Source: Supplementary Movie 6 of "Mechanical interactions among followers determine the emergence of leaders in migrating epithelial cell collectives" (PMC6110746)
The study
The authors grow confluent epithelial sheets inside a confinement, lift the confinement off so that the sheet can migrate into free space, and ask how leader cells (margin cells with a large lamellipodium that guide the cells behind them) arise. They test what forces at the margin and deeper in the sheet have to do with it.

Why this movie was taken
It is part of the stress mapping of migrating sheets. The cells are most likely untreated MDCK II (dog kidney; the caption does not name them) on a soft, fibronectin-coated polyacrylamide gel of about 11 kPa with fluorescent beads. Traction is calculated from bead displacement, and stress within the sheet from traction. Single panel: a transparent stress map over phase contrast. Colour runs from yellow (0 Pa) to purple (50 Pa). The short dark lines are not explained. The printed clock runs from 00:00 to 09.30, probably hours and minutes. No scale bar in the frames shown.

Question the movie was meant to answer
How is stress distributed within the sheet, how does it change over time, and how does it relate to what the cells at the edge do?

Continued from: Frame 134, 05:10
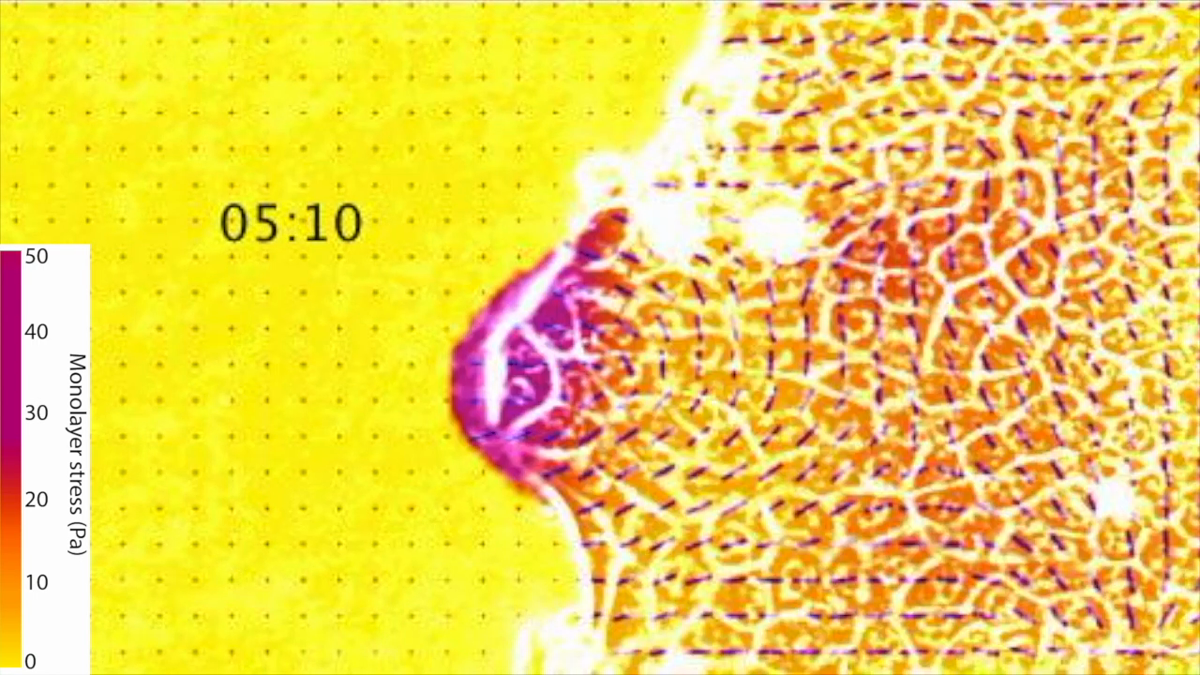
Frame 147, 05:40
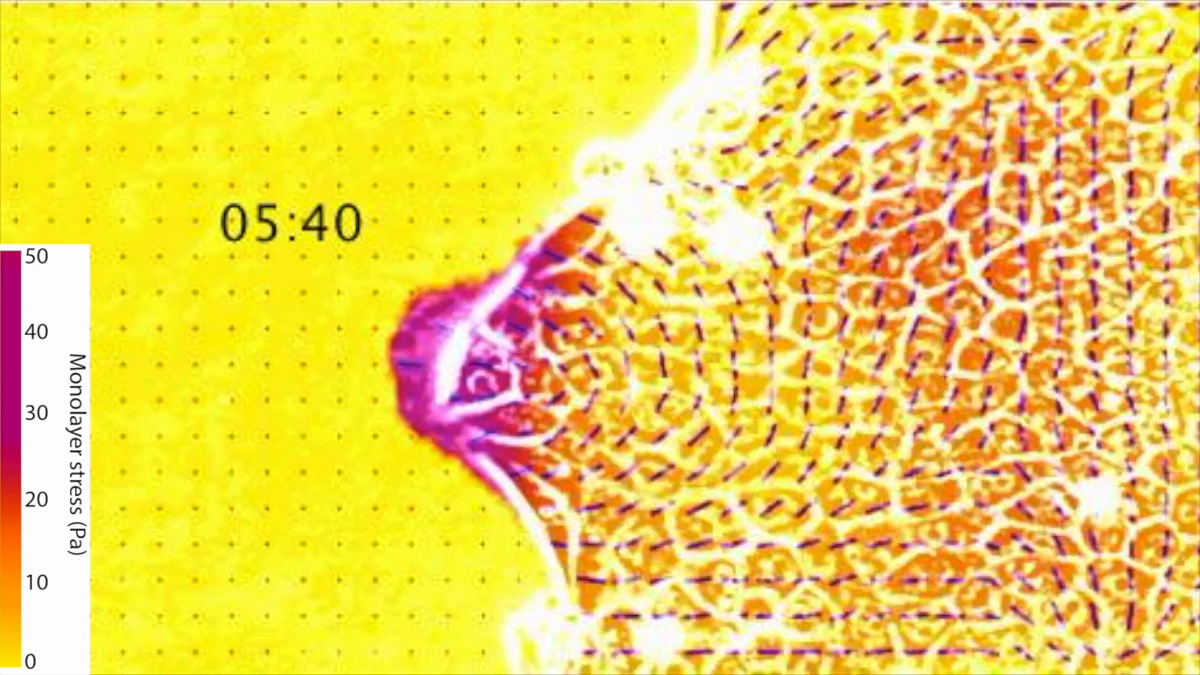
The leader returns to strong protrusion while its body keeps following, so the outgrowth becomes more finger-like. Its body advances at an almost constant pace, about a third of a cell width every ten minutes, but its front gains most after 05:30. The lamellipodium therefore lengthens again, from under one cell width to more than one, so the shortening seen at 05:10 was temporary. Protrusion also concentrates at the front, probably as Arp2/3 assembly narrows there, while the flanks turn concave. The smooth lower flank could be held by a contractile actin cable: in other epithelial fingers, cables run along the sides and restrain protrusion by neighbouring cells (PMC5664975), but actin is not labelled here.

The lamellipodium, the leader's body and its nearest neighbours all stay at about 27 Pa or more, while stress along the lower flank rises modestly to about 15–20 Pa. A few rows back, followers carry less than about 10 Pa, with lines arching across the advance direction. They still move forward and, in the traction map of this field, still pull rearward on the gel, so faster protrusion needs no renewed rear tension. Deeper tissue remains near 15 Pa.

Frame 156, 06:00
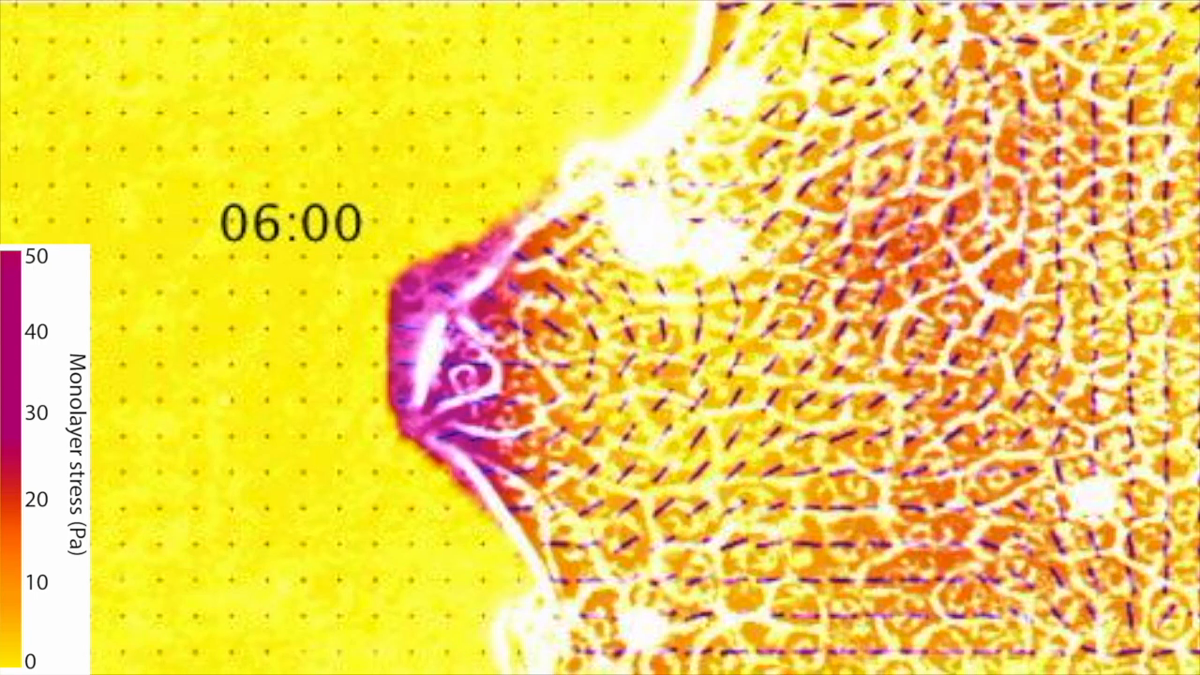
The leader's body keeps crawling while protrusive activity spreads to its upper flank. Its nucleus and bright-rimmed body advance by about a fifth to a third of a cell width in each ten-minute step. The mapped tip does not move, but its front is perfectly straight at 06:00 and probably marks the limit of the map, so a real pause in protrusion cannot be told from the coarse outline. Actomyosin is probably still pulling the body onto front adhesions. Meanwhile a broad lamella spreads along the upper flank, first by 05:50 and farther by 06:00, so the narrowing at 05:40 was temporary. Rac and Arp2/3 activity may be reorienting within the leader, or the upper neighbour may be adding its own protrusion; without a membrane label, ownership is unclear. The smooth lower flank also advances, without a comparable lamella.

Leader stress stays at about 27 Pa or more, and the upper neighbour's body is only slightly lower, near 24 Pa, with the lower flank near 15–20 Pa. Followers remain below about 10 Pa, but by 06:00 their arching lines become partly oblique, perhaps reflecting slightly better load transfer. There is still no renewed high-stress follower patch.

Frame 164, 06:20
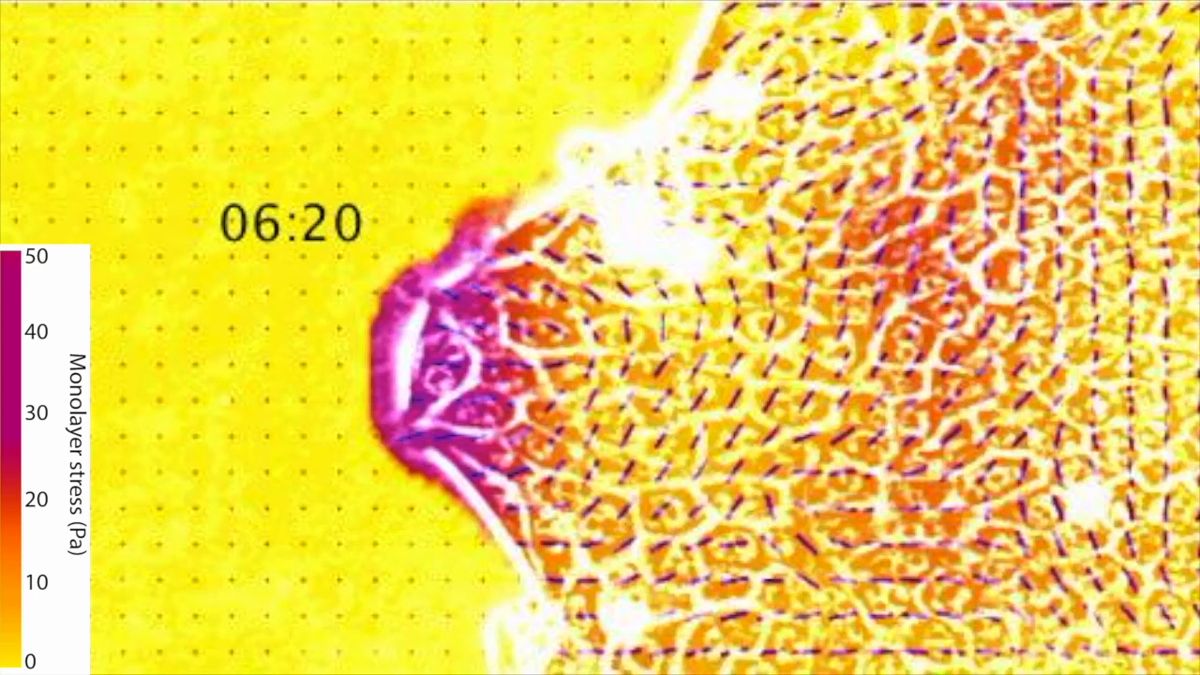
The leader advances steadily and shares its high tension with its nearest neighbours. Its nucleus and bright-rimmed body move about a fifth of a cell width in each ten-minute step. The mapped lamellipodium gains a little by 06:10 and not by 06:20, but its front is still straight, so the outline is too coarse to show whether protrusion and hauling alternate. Arp2/3 assembly at the front and actomyosin hauling probably continue together.

The lamella on the upper flank divides by 06:20: a notch now separates the leader's front from a lobe beside the upper neighbour. This makes that neighbour's own protrusion more plausible, although a retracting part of the leader's lamella, or a gap in the map, could leave a similar shape.

Stress in the leader's body and adjoining lower neighbour stays at about 27 Pa or more, and it also climbs in the next rows, from about 15 to over 20 Pa two cells back and from near 3 to about 13 Pa three cells back, consistent with load sharing through junctions. Farther back, followers remain below about 10 Pa, with oblique or transverse lines, so the sharing is local. Much deeper, the tissue stays near 15–18 Pa without a clear change.

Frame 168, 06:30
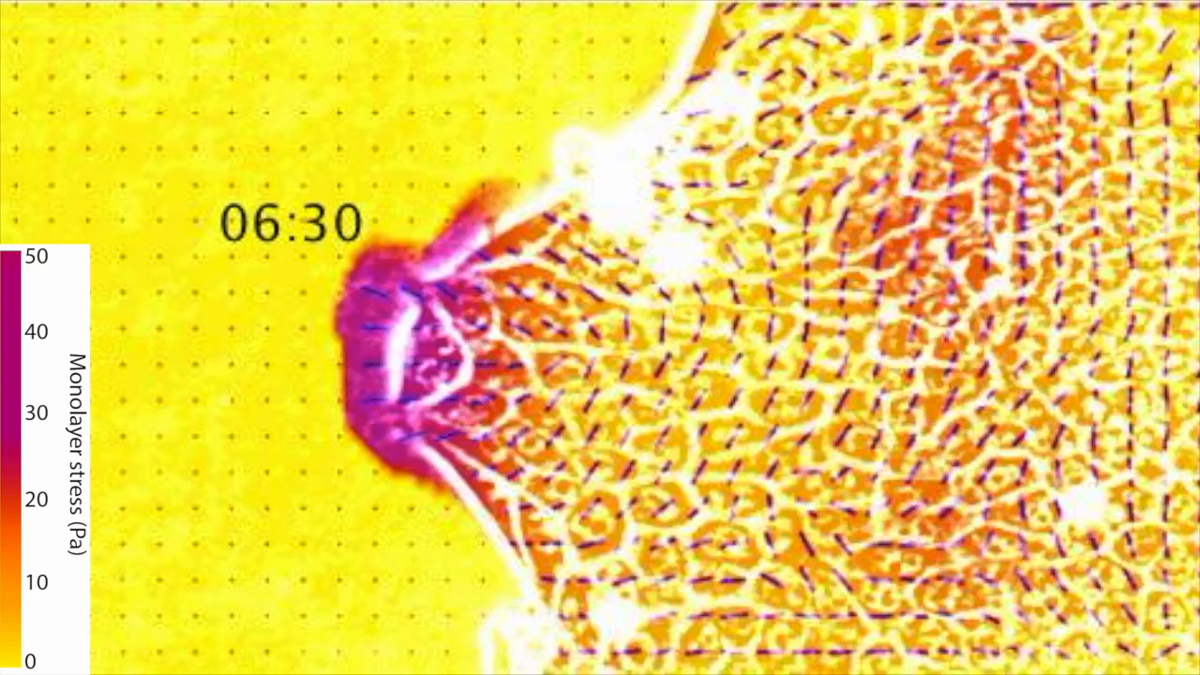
The leader extends a much larger lamellipodium while keeping its tension at the front. Within ten minutes, the mapped lamellipodium advances by over half a cell width across the whole front, most at the upper corner. The bright-rimmed body follows by only about a fifth of a cell width, so the thin sheet lengthens markedly. Some of this jump may be the map catching up after its front stayed straight at 06:10–06:20, but the longer sheet is clear, and Arp2/3 assembly is probably outrunning actomyosin hauling, with new adhesions anchoring the extension.

The upper notch deepens beside the leader's expanding front, while the neighbouring lobe stays as a narrow strip along the flank. Protrusion therefore favours the leader, though who owns the lobe remains unclear.

Stress stays at about 27 Pa or more in the lamellipodium and the leader's body, and the lower neighbour remains about as loaded, so the sharing seen at 06:20 continues beside the leader. It eases only slightly two to three cells back. Followers farther behind remain below about 10 Pa, and the deep region hardly changes. This protrusion thus comes without renewed loading from the rear, consistent with the leader pulling mainly against its own adhesions.

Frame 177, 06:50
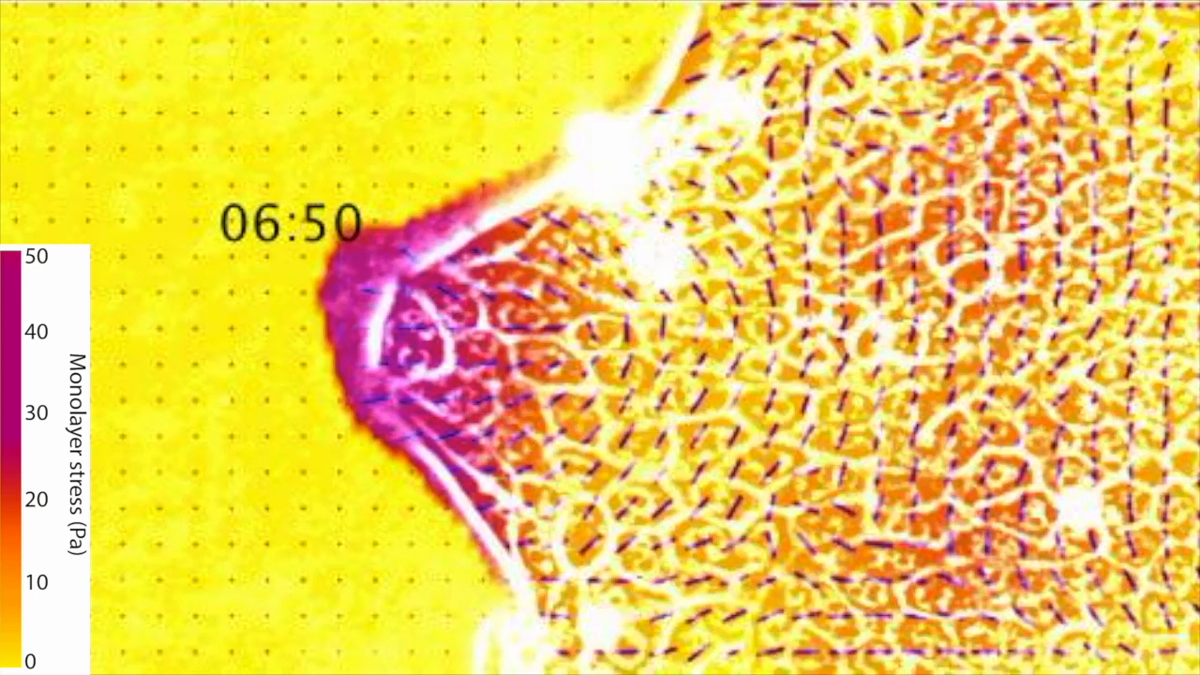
The leader keeps moving its body forward and steers its protrusion toward its upper flank. The bright-rimmed body advances by about a fifth to a quarter of a cell width in each step. The mapped tip holds its place at 06:40 and then moves out from the upper corner by 06:50, while the lower front pulls back slightly, making the outgrowth more pointed. Rac and Arp2/3 activity is probably being redistributed along the edge. The upper notch fills by 06:40 and becomes one continuous lamella, so the separation at 06:20–06:30 was transient and gives little support for an independently protruding neighbour.

Tension spreads farther back. The leader and its lower neighbour stay at about 27 Pa or more, and cells two to three rows behind rise from roughly 10–19 to about 20–23 Pa, with lines mostly along the advance direction. This fits load passing through junctions, though these cells may also be contracting; the traction map of this field shows them pulling strongly on the gel too. A few rows farther back, stress remains below about 10 Pa with oblique or transverse lines, so coupling extends only locally. The deeper region becomes broader and more diffuse, near 15–18 Pa, still separate from the leader's load.

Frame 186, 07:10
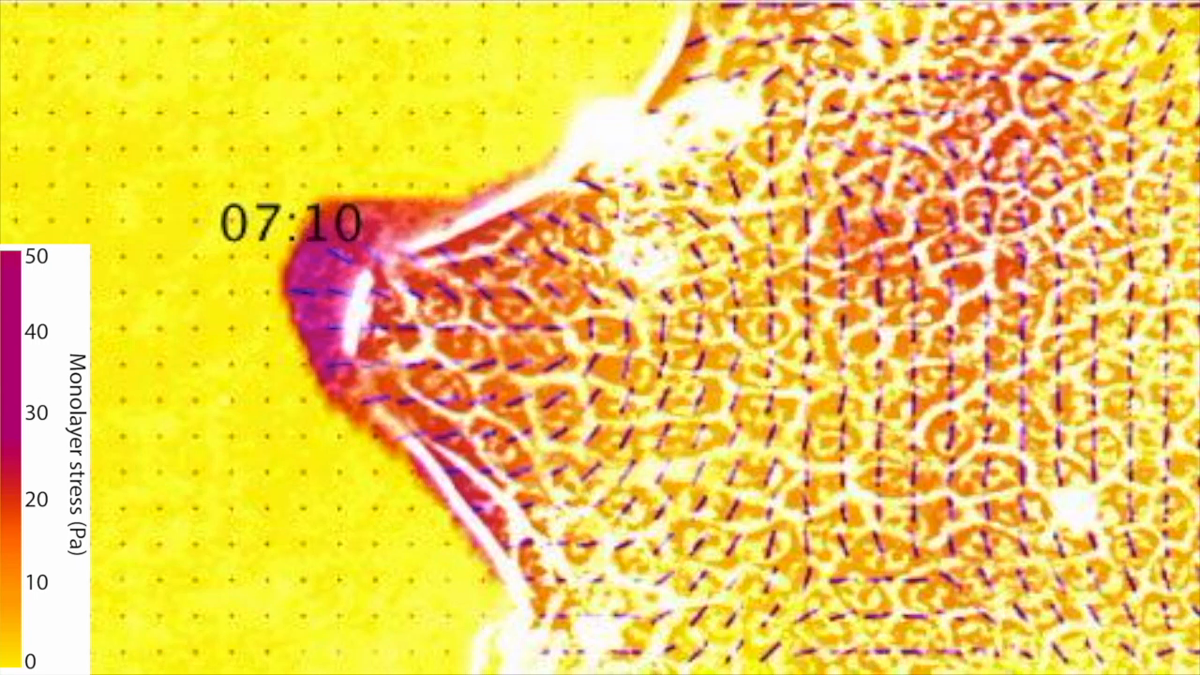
The leader pushes forward at its upper front while losing much of the tension in its body. By 07:00 its front advances strongly, mainly at the upper corner, and the bright-rimmed body follows by less; by 07:10 the body and tip both move on by similar, smaller amounts. Thin lamella also fills the concave upper flank, probably through Arp2/3 assembly.

Stress stays at about 27 Pa or more only in the front of the lamellipodium. It falls to about 20 Pa in the leader's body and 15–20 Pa in its lower neighbour, while several rows behind hold about 12–15 Pa with lines along the advance direction. The steep drop behind the leader has thus flattened, which weakens the case for sharp local decoupling. Loss of grip is an unlikely reason, because the traction map of this field still shows strong pull on the gel under the leader and several rows behind it. Load may instead be spread over more of the crawling cells.

Deeper followers on the upper side reach only about 19 Pa, and cells between remain below about 10 Pa with largely transverse lines, so this is not renewed loading of the leader.

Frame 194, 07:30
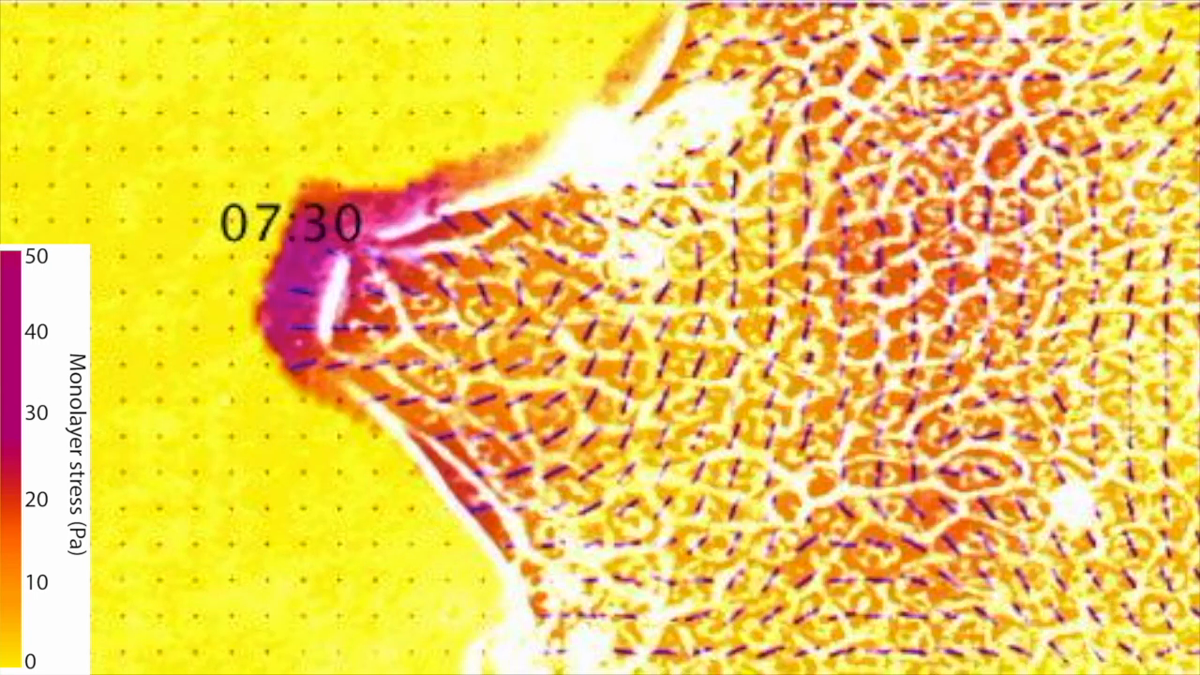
The leader now advances more smoothly: its tip and bright-rimmed body move outward by similar amounts in both ten-minute steps, so the lamellipodium keeps its length. Arp2/3 assembly at the front and actomyosin hauling are probably running together. The upper-flank lamella extends farther back along the outgrowth, and by 07:20 a thin lamella also appears on the upper margin beyond the rounded cells. That site, well away from the leader, suggests margin cells there are protruding themselves, and the traction map of this field shows a strong patch of pull on the gel at that margin.

Tension is highest in the leader's thin front and adjoining upper flank, at roughly 21 to 27 Pa or more. Its lower neighbour and the rows behind ease to about 5–13 Pa, with lines more oblique by 07:30. This partly reverses the backward sharing at 07:10. The cells behind nevertheless keep pulling on the gel, so low stress among them is not idleness.

Deep upper followers peak near 25 Pa at 07:20, then fall to about 17 Pa as milder stress spreads lower. A single time point could be noise, and nothing links it to the leader or new lamella.

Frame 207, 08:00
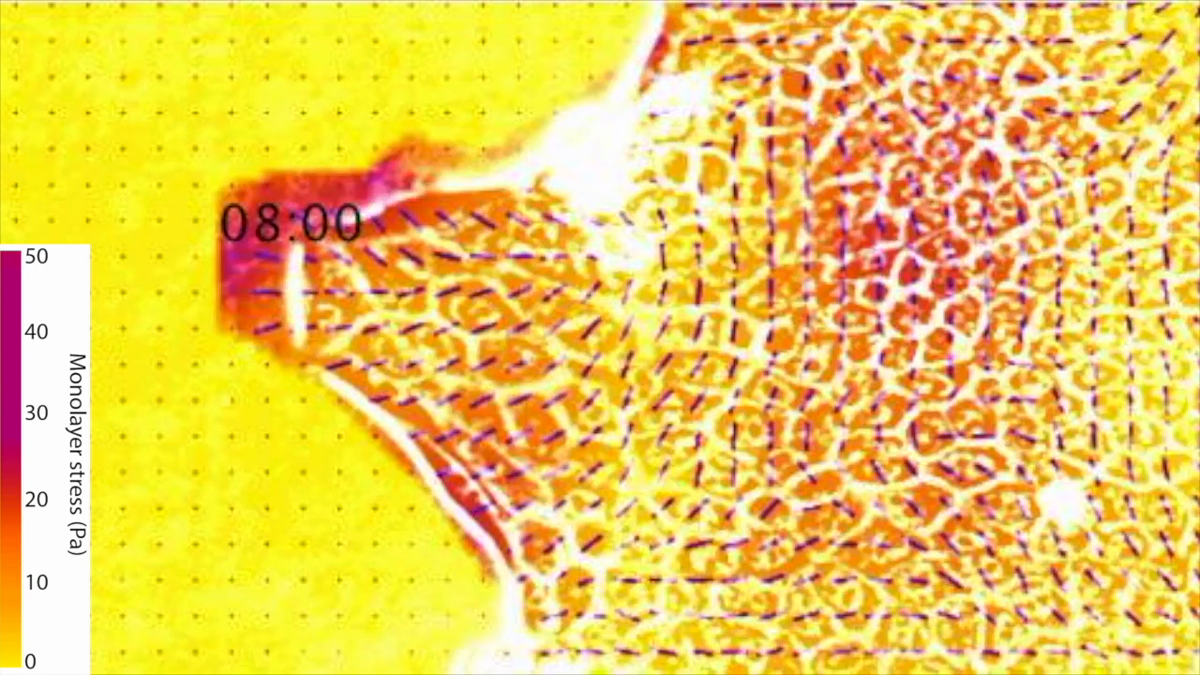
The leader keeps advancing while the tension it carries falls. Its body moves a little in each step, most in the last ten minutes. The mapped tip holds until 07:40 and then jumps ahead, but the outline moves in coarse steps and its straight front at 08:00 probably marks the limit of the map, so alternating hauling and protrusion cannot be claimed. The true tip may lie farther out.

Stress in the lamellipodium drops from about 25 to roughly 18–23 Pa, mostly by 07:50, and in the leader's body to 10–15 Pa, so advance does not require peak stress. The leader has not let go: the traction map of this field still shows strong pull on the gel beneath its lamellipodium and body. Tension stored in the sheet and grip on the gel have therefore come apart, perhaps because the cells behind push their own way forward. Lines behind the leader align with its advance, suggesting mild, shared tension through junctions rather than strong towing.

Deep upper followers rise again to about 20 Pa, a modest change. Low-stress cells still separate them from the leader. On the upper margin, cell bodies catch up with the thin lamella, supporting independent crawling there.

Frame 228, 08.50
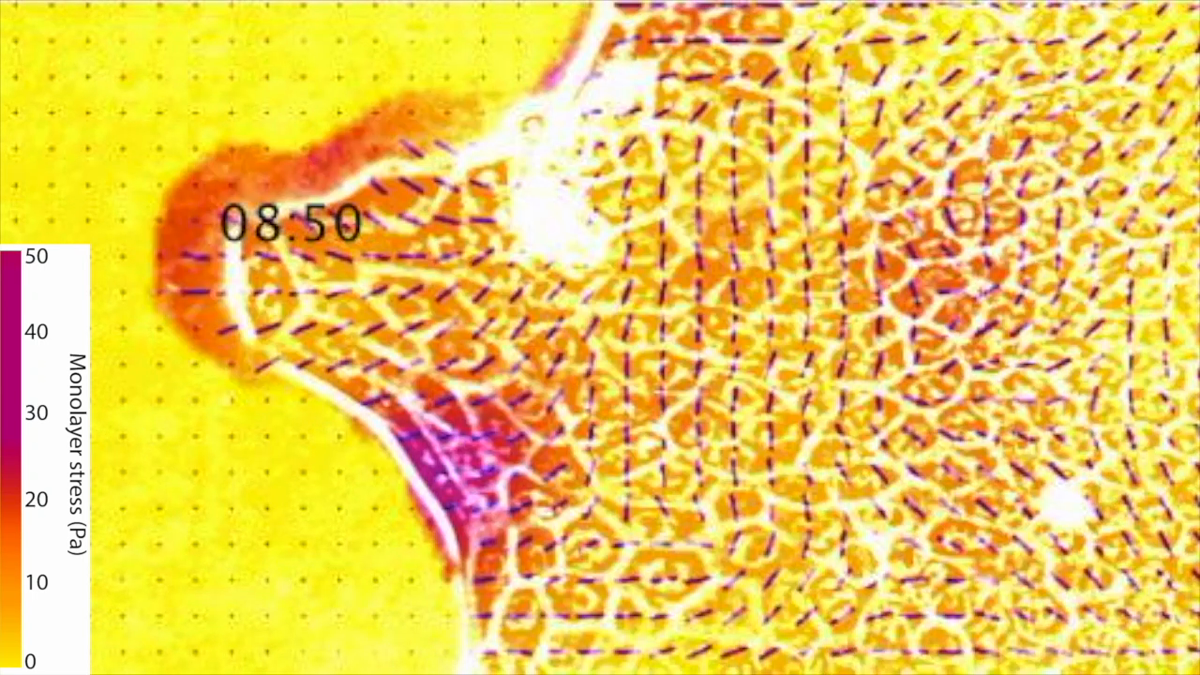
The outgrowth keeps advancing while high tension moves from its leader to the cells at its lower base. The leader's tip and bright-rimmed body move outward by about the same amount, more than a cell width, so the lamellipodium keeps its length. Yet stress there eases to about 15–18 Pa, mostly after 08:30, and falls below 10 Pa in the body. This strengthens the view that advance, once established, needs little stored tension. The leader is still working: the traction map of this field shows strong pull on the gel under it.

From 08:30, stress along the concave lower flank climbs from about 20–22 to 27 Pa or more and spreads several cells inward. That flank advances less than the leader or the margin below it, so cells there may be strained between the two, or contracting more themselves, perhaps along an edge actin cable. The traction map shows almost no pull on the gel beneath the loaded cells but strong pull just behind them, so their tension probably comes through junctions from those followers. It resembles the loading before the first leader, but this patch touches the margin and no lamellipodium has formed there. Deep upper followers meanwhile relax to about 10–15 Pa.

